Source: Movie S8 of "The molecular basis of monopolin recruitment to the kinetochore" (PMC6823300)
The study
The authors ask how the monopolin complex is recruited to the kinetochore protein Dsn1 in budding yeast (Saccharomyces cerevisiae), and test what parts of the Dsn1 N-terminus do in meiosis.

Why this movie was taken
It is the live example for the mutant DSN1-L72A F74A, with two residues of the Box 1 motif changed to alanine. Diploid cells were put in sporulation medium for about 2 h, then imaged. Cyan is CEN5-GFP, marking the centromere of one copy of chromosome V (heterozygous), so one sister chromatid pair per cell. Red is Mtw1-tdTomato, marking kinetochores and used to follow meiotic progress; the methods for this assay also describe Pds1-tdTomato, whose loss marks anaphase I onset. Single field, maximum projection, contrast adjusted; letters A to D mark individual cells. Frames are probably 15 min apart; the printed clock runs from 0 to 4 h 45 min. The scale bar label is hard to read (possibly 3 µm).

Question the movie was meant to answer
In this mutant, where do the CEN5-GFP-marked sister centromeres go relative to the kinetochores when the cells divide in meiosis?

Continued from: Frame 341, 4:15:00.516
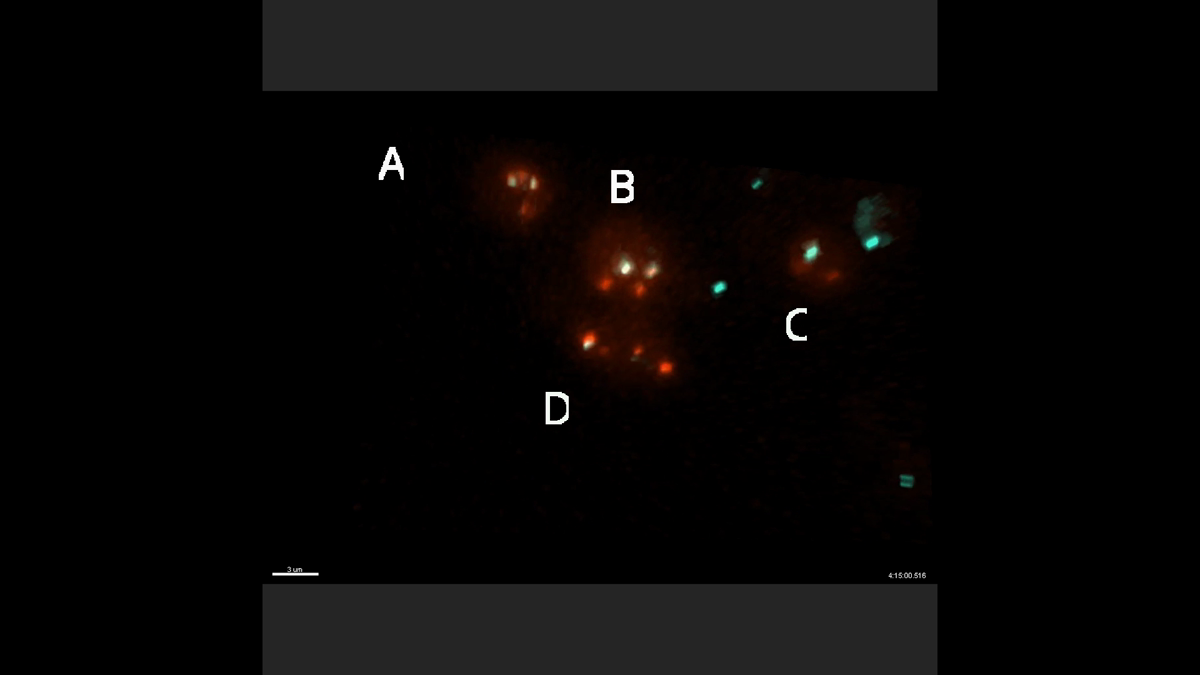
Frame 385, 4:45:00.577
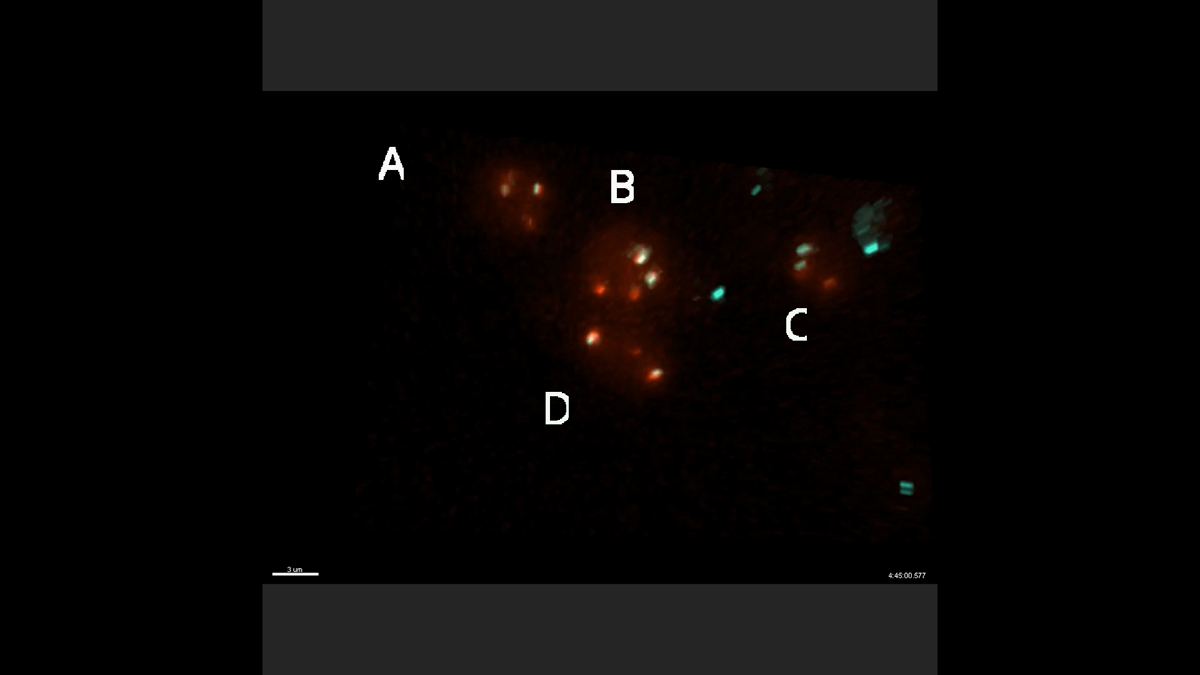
Cell D has finally sent its CEN5-marked sisters to opposite ends, but its second division looks abnormal. The sister that lay beside an inner Mtw1 cluster at 4:15 had joined the outermost cluster by 4:30 and stayed there at 4:45, so it was probably lagging on its way to a pole. The outer clusters, each with CEN5, are about 4.9 µm apart. One inner cluster has faded from view and the other is faint, so D does not show four equal kinetochore groups as the other cells did. Unequal partition or a failed second division could explain this, though focus contributes. In cells whose Dsn1 lacks the monopolin-binding region, one DNA mass is likewise split into unequal parts on two spindles (PMC3701701).

C's CEN5 foci are distinct again, about 1 µm apart, confirming that they had only overlapped in projection. A's have spread from about 1.4 to 2.1 µm, and B's pair has turned while keeping its spacing, as settled products might. All four cells end with separated sisters, which meiosis II would produce anyway; the evidence for a meiosis I defect lies in the earlier splits in A and D, not in these endpoints.

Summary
In meiosis I, monopolin normally clamps sister kinetochores through the Dsn1 N-terminus so that sisters travel together; they part in meiosis II. In this Box 1 mutant, the three cells that could be followed (A, C and D) attempted two rounds of kinetochore segregation, but not in step. A formed two Mtw1 clusters by 0:45, pulled them about 4.7 µm apart by 1:00, and drew them back by 1:30. It had four clusters on what looked like two short parallel spindles at 1:45 and separated them at 2:00. C showed two clusters at 0:45 and four by 1:45. D's diffuse tdTomato condensed by 2:00. It formed two clusters at 2:45, moved them apart at 3:00, drew them together at 3:15, separated them again from 3:30, and showed four unequal ones at 4:15. B was past meiosis I when imaging began. After division, clusters in A and C gathered again, probably as spindles disassembled. Every labelled cell ended with two separate CEN5 foci.

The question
In at least some cells, sisters go to opposite poles at meiosis I. In A, CEN5 was stretched between the poles at 0:45 and lay at both poles at 1:00, unequally bright. Each mass kept a signal at 1:15, and the sisters sat on separate spindles at 1:45; the authors also scored A as opposite-pole segregation. In D, each of two Mtw1 clusters carried CEN5 at 2:45 and 3:00, just as the tdTomato haze fell. C is ambiguous: its main CEN5 signal sat at one cluster at 0:45, favouring co-segregation, but its spindle pairing at 1:45 is unreadable. The authors' caption letters as C an opposite-pole cell whose second division fails; here that description fits D better, since C resolved four clear clusters. B is uninformative, and the authors left it unscored. Separated foci at 4:45 are expected after any meiosis II. Four cells, without a wild-type control, cannot give a frequency.

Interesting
One of D's split sisters left its pole, smeared between the kinetochore masses at 3:45 and lay near its sister's mass at 4:00, while the masses stayed apart. Residual centromeric cohesin could tether bioriented sisters, as in Dsn1 mutants that cannot bind monopolin (PMC3701701); a lone sister changing attachment would look similar. Confidence is low to moderate, because rotation and projection could mimic this. Imaging a spindle pole marker in 3D at 1 to 2 min intervals, with and without Rec8 protection (Sgo1 depletion), would test it.

D's first division came about 2 h after A's (3:00 against 1:00). About 1.5 h of this lag came before its tdTomato condensed (2:00 against 0:30 in A), which suits ordinary asynchrony in meiotic entry. Condensation to two clusters then took 45 min in D and 15 min in A, so a checkpoint delay from faulty attachments remains possible. Synchronised release from a prophase I arrest, with and without Mad2, would separate these.

Several unlabelled cells kept CEN5-GFP without visible Mtw1 and never divided; one showed closely paired bars. They may lack the tdTomato marker, or be arrested or dead. That they did not divide is fairly certain, but not why. A viability dye, genotyping and a second kinetochore marker would help.

